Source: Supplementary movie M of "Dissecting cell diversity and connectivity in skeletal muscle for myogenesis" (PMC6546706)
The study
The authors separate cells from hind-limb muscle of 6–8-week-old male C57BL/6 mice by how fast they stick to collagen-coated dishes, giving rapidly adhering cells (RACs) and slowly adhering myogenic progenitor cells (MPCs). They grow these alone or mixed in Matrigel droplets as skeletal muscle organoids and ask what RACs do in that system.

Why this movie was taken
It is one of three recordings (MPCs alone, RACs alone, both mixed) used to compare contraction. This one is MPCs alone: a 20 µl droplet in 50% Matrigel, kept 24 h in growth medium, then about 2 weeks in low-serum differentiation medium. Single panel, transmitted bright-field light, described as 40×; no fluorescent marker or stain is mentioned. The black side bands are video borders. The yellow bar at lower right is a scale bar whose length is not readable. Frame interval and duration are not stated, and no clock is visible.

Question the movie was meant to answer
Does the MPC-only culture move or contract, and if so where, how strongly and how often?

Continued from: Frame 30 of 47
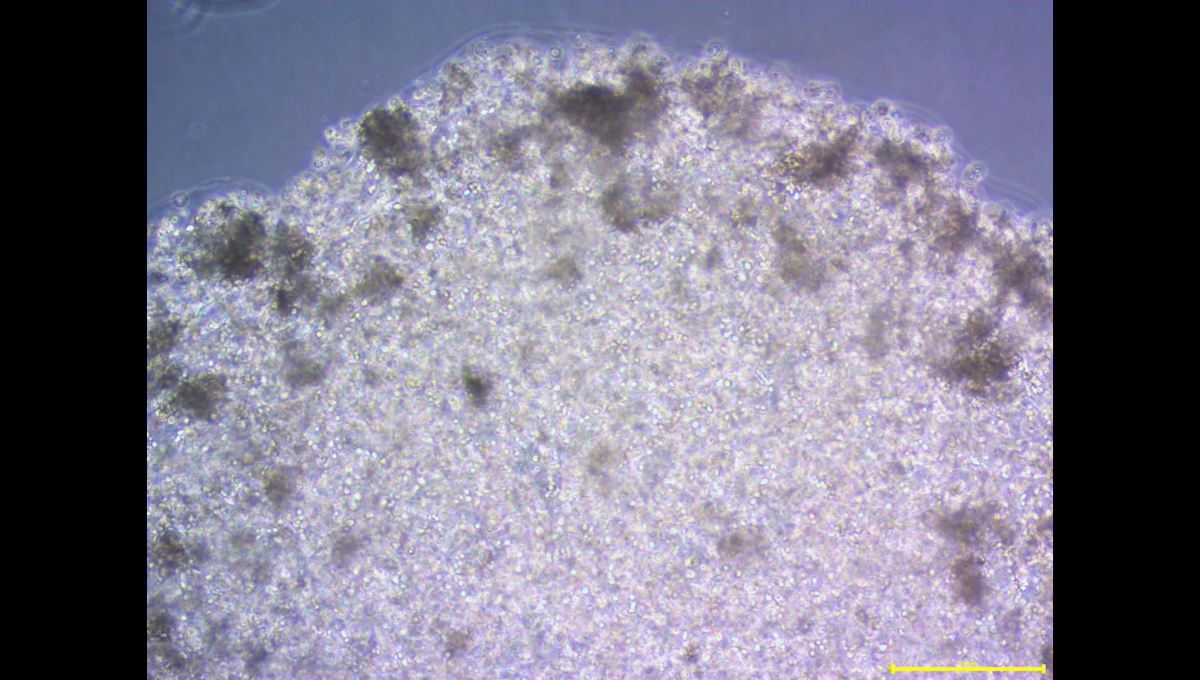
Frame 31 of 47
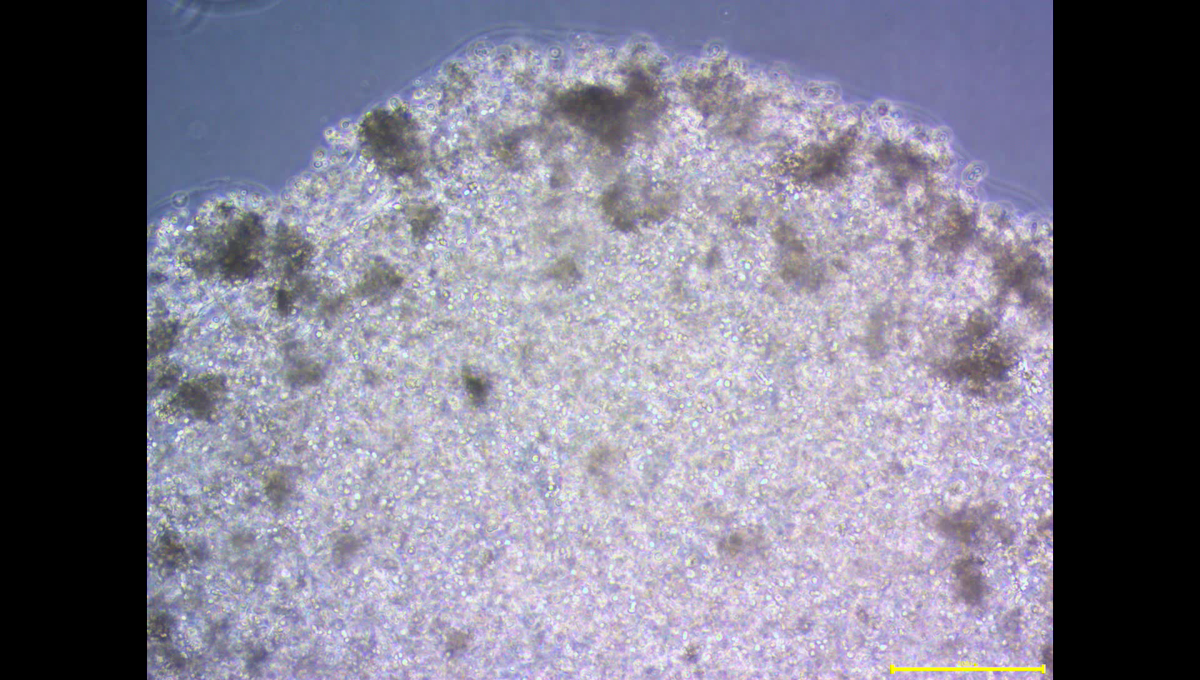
The MPC culture does not contract over this single step. On the crowded flank, the rim aggregates, the rod-shaped clump beneath them and the small dense clump deeper in the gel keep their spacing, and the pale elongated outlines running between the aggregates neither shorten nor bend. The cells bulging at the gel surface also stay in place, although the edge, with medium on its outer side and at most a thin film arching over some of the cells, is probably where a weak pull would show most easily.

Because these frames are adjacent, they give a direct check for a twitch under way, and none is caught. That adds little to the longer quiet intervals already seen: the visible cells are not moving the gel, but whether myotubes are absent, immature or resting is still unresolved.

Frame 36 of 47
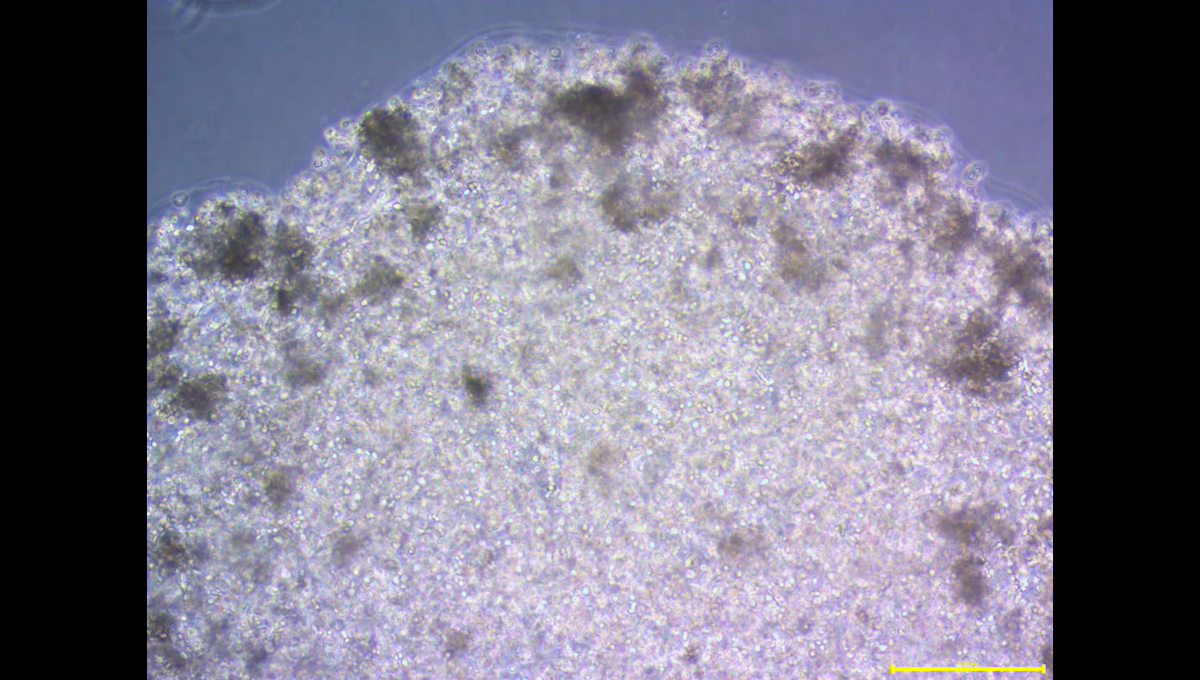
The MPC culture remains mechanically quiet through about three quarters of the recording. The pale elongated outlines between the two large rim aggregates, the best candidates for myotubes here, keep their length and course at every step. The aggregates at either end of them, the rod-shaped clump and the small dense clump deeper in the gel show no pull-and-release, and the cells bulging at the surface stay in place. One frame late in the interval shows rim and interior about a micrometre closer, then the next reverses it; because cells shift alike across the whole width and do not converge sideways, vibration explains this better than a contraction.

The same sites have now been quiet in every interval examined, so a regular pacemaker-like rhythm strong enough to move the gel is unlikely, unless its beats fell between frames. Spontaneous twitching needs both an electrically excitable membrane that fires and sarcomeres that respond; losing either step would give this stillness. The movie therefore supports a lack of visible contraction by MPCs alone, without showing which step is missing or whether RACs would supply it.

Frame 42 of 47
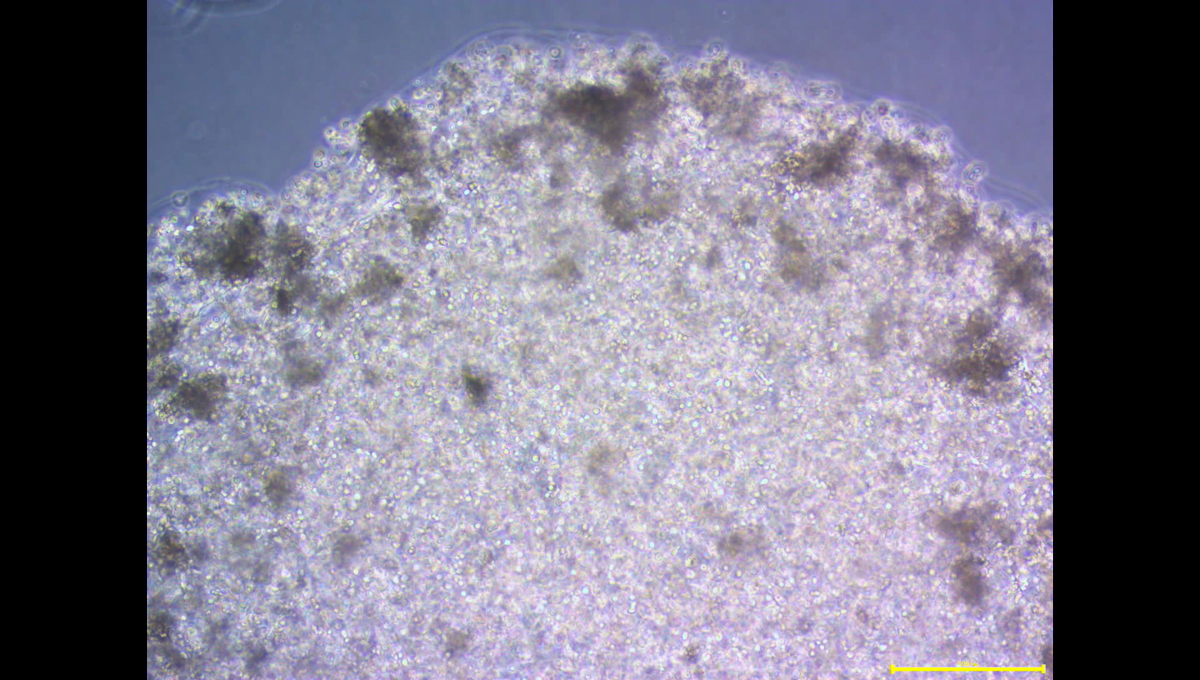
The MPC culture stays mechanically quiet to almost nine tenths of the recording, with no twitch or slow pull in this interval. The pale elongated outlines between the two large rim aggregates keep their length. The small dense clump deeper in the gel, the aggregates and the surface cells hold their spacing at every step.

The stillness may partly reflect the moment of filming rather than the cells' developmental state. Spontaneous twitching in cultured myotubes depends on temperature and on the ionic and metabolic state of the medium, so a culture cooled on the stage or short of ATP could fall silent even with sarcomeres in place. Neither condition is known here, and comparison with the mixed culture is informative only if it was filmed the same way. For this field, the result remains no visible contraction by MPCs alone, with its cause unresolved.

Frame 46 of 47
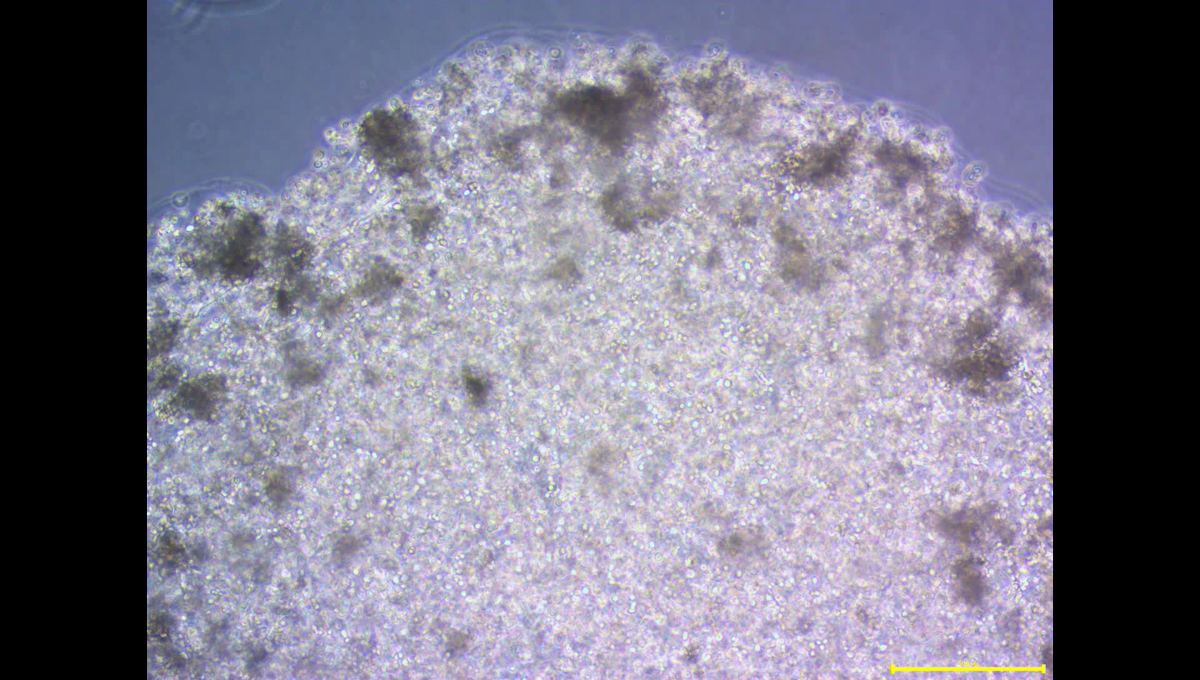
The MPC culture stays at rest almost to the end of the recording, with no contraction in this interval. Beneath the top of the droplet, the largest rim aggregate, the curved clump below it and the small dense clump deeper in the gel keep their spacing at every step. Short, fine projections at the lower edge of the curved clump neither retract nor pull on the round bodies beside them. They may be cell processes or the ends of thin myotubes, but bright field cannot tell which.

For the movie's question, then, the MPCs offer no visible contraction site, and so no strength or rhythm to measure, in the frames examined. That fits failure to build a force-producing fibre network, but also fits immature or silent myotubes. Because only part of one droplet is in view, activity elsewhere cannot be excluded, and any role for RACs depends on comparison with the mixed culture.

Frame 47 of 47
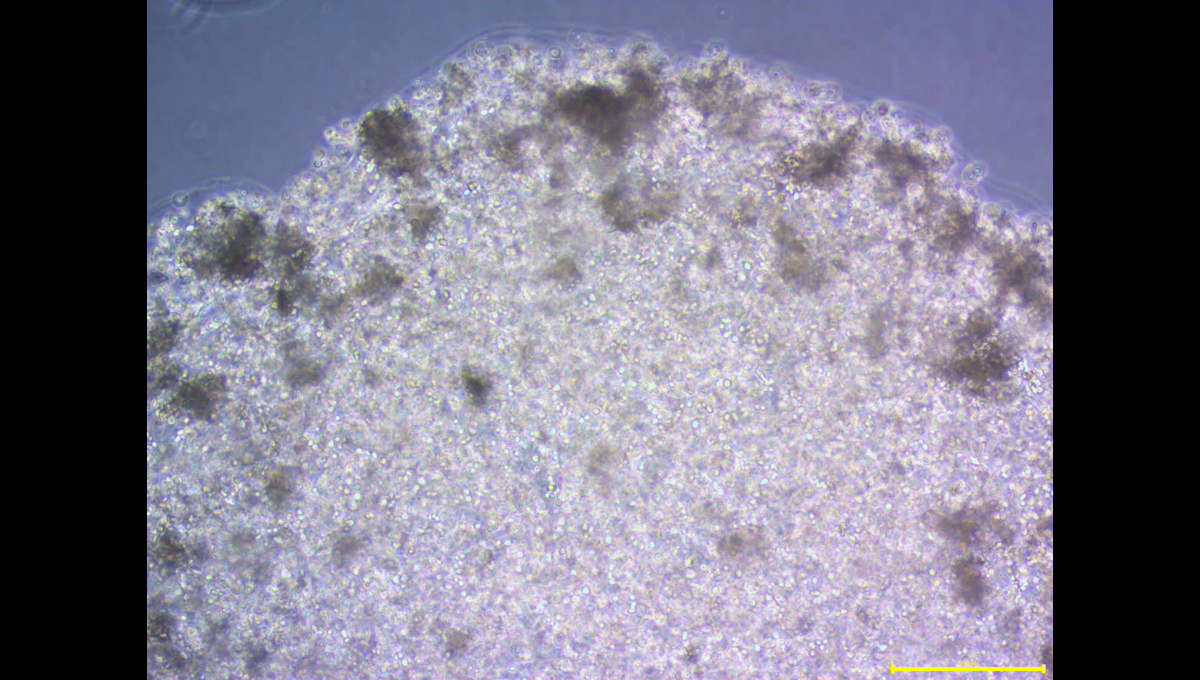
The MPC culture ends the recording as it began, at rest: over this last step the pale elongated outlines between the rim aggregates keep their length and course, and the aggregates, the rod-shaped clump, the small dense clump deeper in the gel and the cells bulging at the surface all hold their spacing.

Across the recording, then, MPCs alone show no visible contraction, either as local twitches or as a shared pull on the gel. The simplest reading is that few or no myotubes here are both mature enough to fire and well enough anchored to move the Matrigel, probably because many cells stayed round, unfused or died. That remains a guess, since silent or hidden myotubes would look the same. In the companion recordings, RACs alone are equally still, whereas the mixed culture shows patches moving back and forth by a few micrometres, out of step with one another, as scattered contractions would. That fits RACs helping supply what is missing, though not whether they act on survival, fusion, maturation or anchorage, and it rests on one recording of each culture.

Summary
Myogenic progenitors, the satellite-cell lineage, normally leave the cell cycle when serum is withdrawn, fuse into myotubes and assemble sarcomeres. A twitch then needs an excitable membrane that fires, calcium release that lets myosin pull on actin, and anchorage that passes the force to the gel. After about two weeks without RACs, this droplet holds mostly small, round, refractile bodies, probably unfused cells and debris. Dense aggregates gather toward the rim, and between two of them lies a short, loose band of roughly parallel outlines that may be myotubes. Times can be given only as frame numbers, because the frame interval is unknown. From frame 1 through frames 8, 18 and 36 to frame 47, the culture stays mechanically quiet: aggregates, surface cells and elongated outlines keep their spacing and length, with neither a twitch nor slow compaction of the gel. The simplest guess is that few myotubes are both mature and well anchored, but silent, weak or hidden ones would look the same.

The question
The MPC-only culture does not visibly move or contract in any of the 47 frames, so there is no contraction site, strength or rhythm to measure. The movie answers this partly. No patch of the droplet moves relative to its surroundings by more than about 1.5 µm, taking the scale bar, equal in length to those labelled 500 µm in the companion movies, as 500 µm. What motion there is (for example frames 4–5 and 35–36) is a micrometre-scale sway shared across the whole width, best explained by vibration. A particle in the medium drifts almost 30 µm over the same frames, so the recording can show movement. In the companion recordings, RACs alone are just as still, while the mixed culture shows local, out-of-step movements of a few micrometres, as scattered contractions would. Strong, sustained or frequent contraction of MPCs alone in this field is therefore unlikely. Brief twitches between frames, weaker movements and activity elsewhere in the droplet remain possible. The contrast fits a helpful effect of RACs, but it rests on one recording of each culture. RACs need not be essential in every setting, since expanded mouse satellite cells contract spontaneously in fibrin gels with Matrigel (PMC6141091).

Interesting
1. Dense aggregates are concentrated toward the rim: they shade roughly half of the outer 300 µm but about a twentieth of the area beyond 650 µm, where single round bodies are at least as crowded (frames 1–47). Better oxygen and nutrient supply could favour growth near the rim, or dying cells could be compacting there. The pattern is clear in this field; its cause is a guess. Sections stained for viability, proliferation and hypoxia, in droplets of different sizes, would test it.

2. Faint elongated outlines lie mainly among the flank aggregates, the clearest as a loose parallel band along the rim that never changes length. Local crowding may let MPCs touch and fuse there, though single spindle cells or matrix strands are possible. Confidence is low. Confocal imaging of myosin heavy chain, nuclei and laminin would identify them; electrical stimulation with calcium imaging would show whether any are excitable, since cultured myotubes can be silent until stimulated (PMC8776910).

3. Most bodies remain small, roughly 10–20 µm across, round and separate, and none visibly crawls. They could be dead, quiescent or trapped cells that never spread in Matrigel. The shape is clear, but the state is unknown, and the recording may be too short for crawling. Live/dead staining, Pax7 and myogenin labelling, and hours-long time-lapse would separate these.

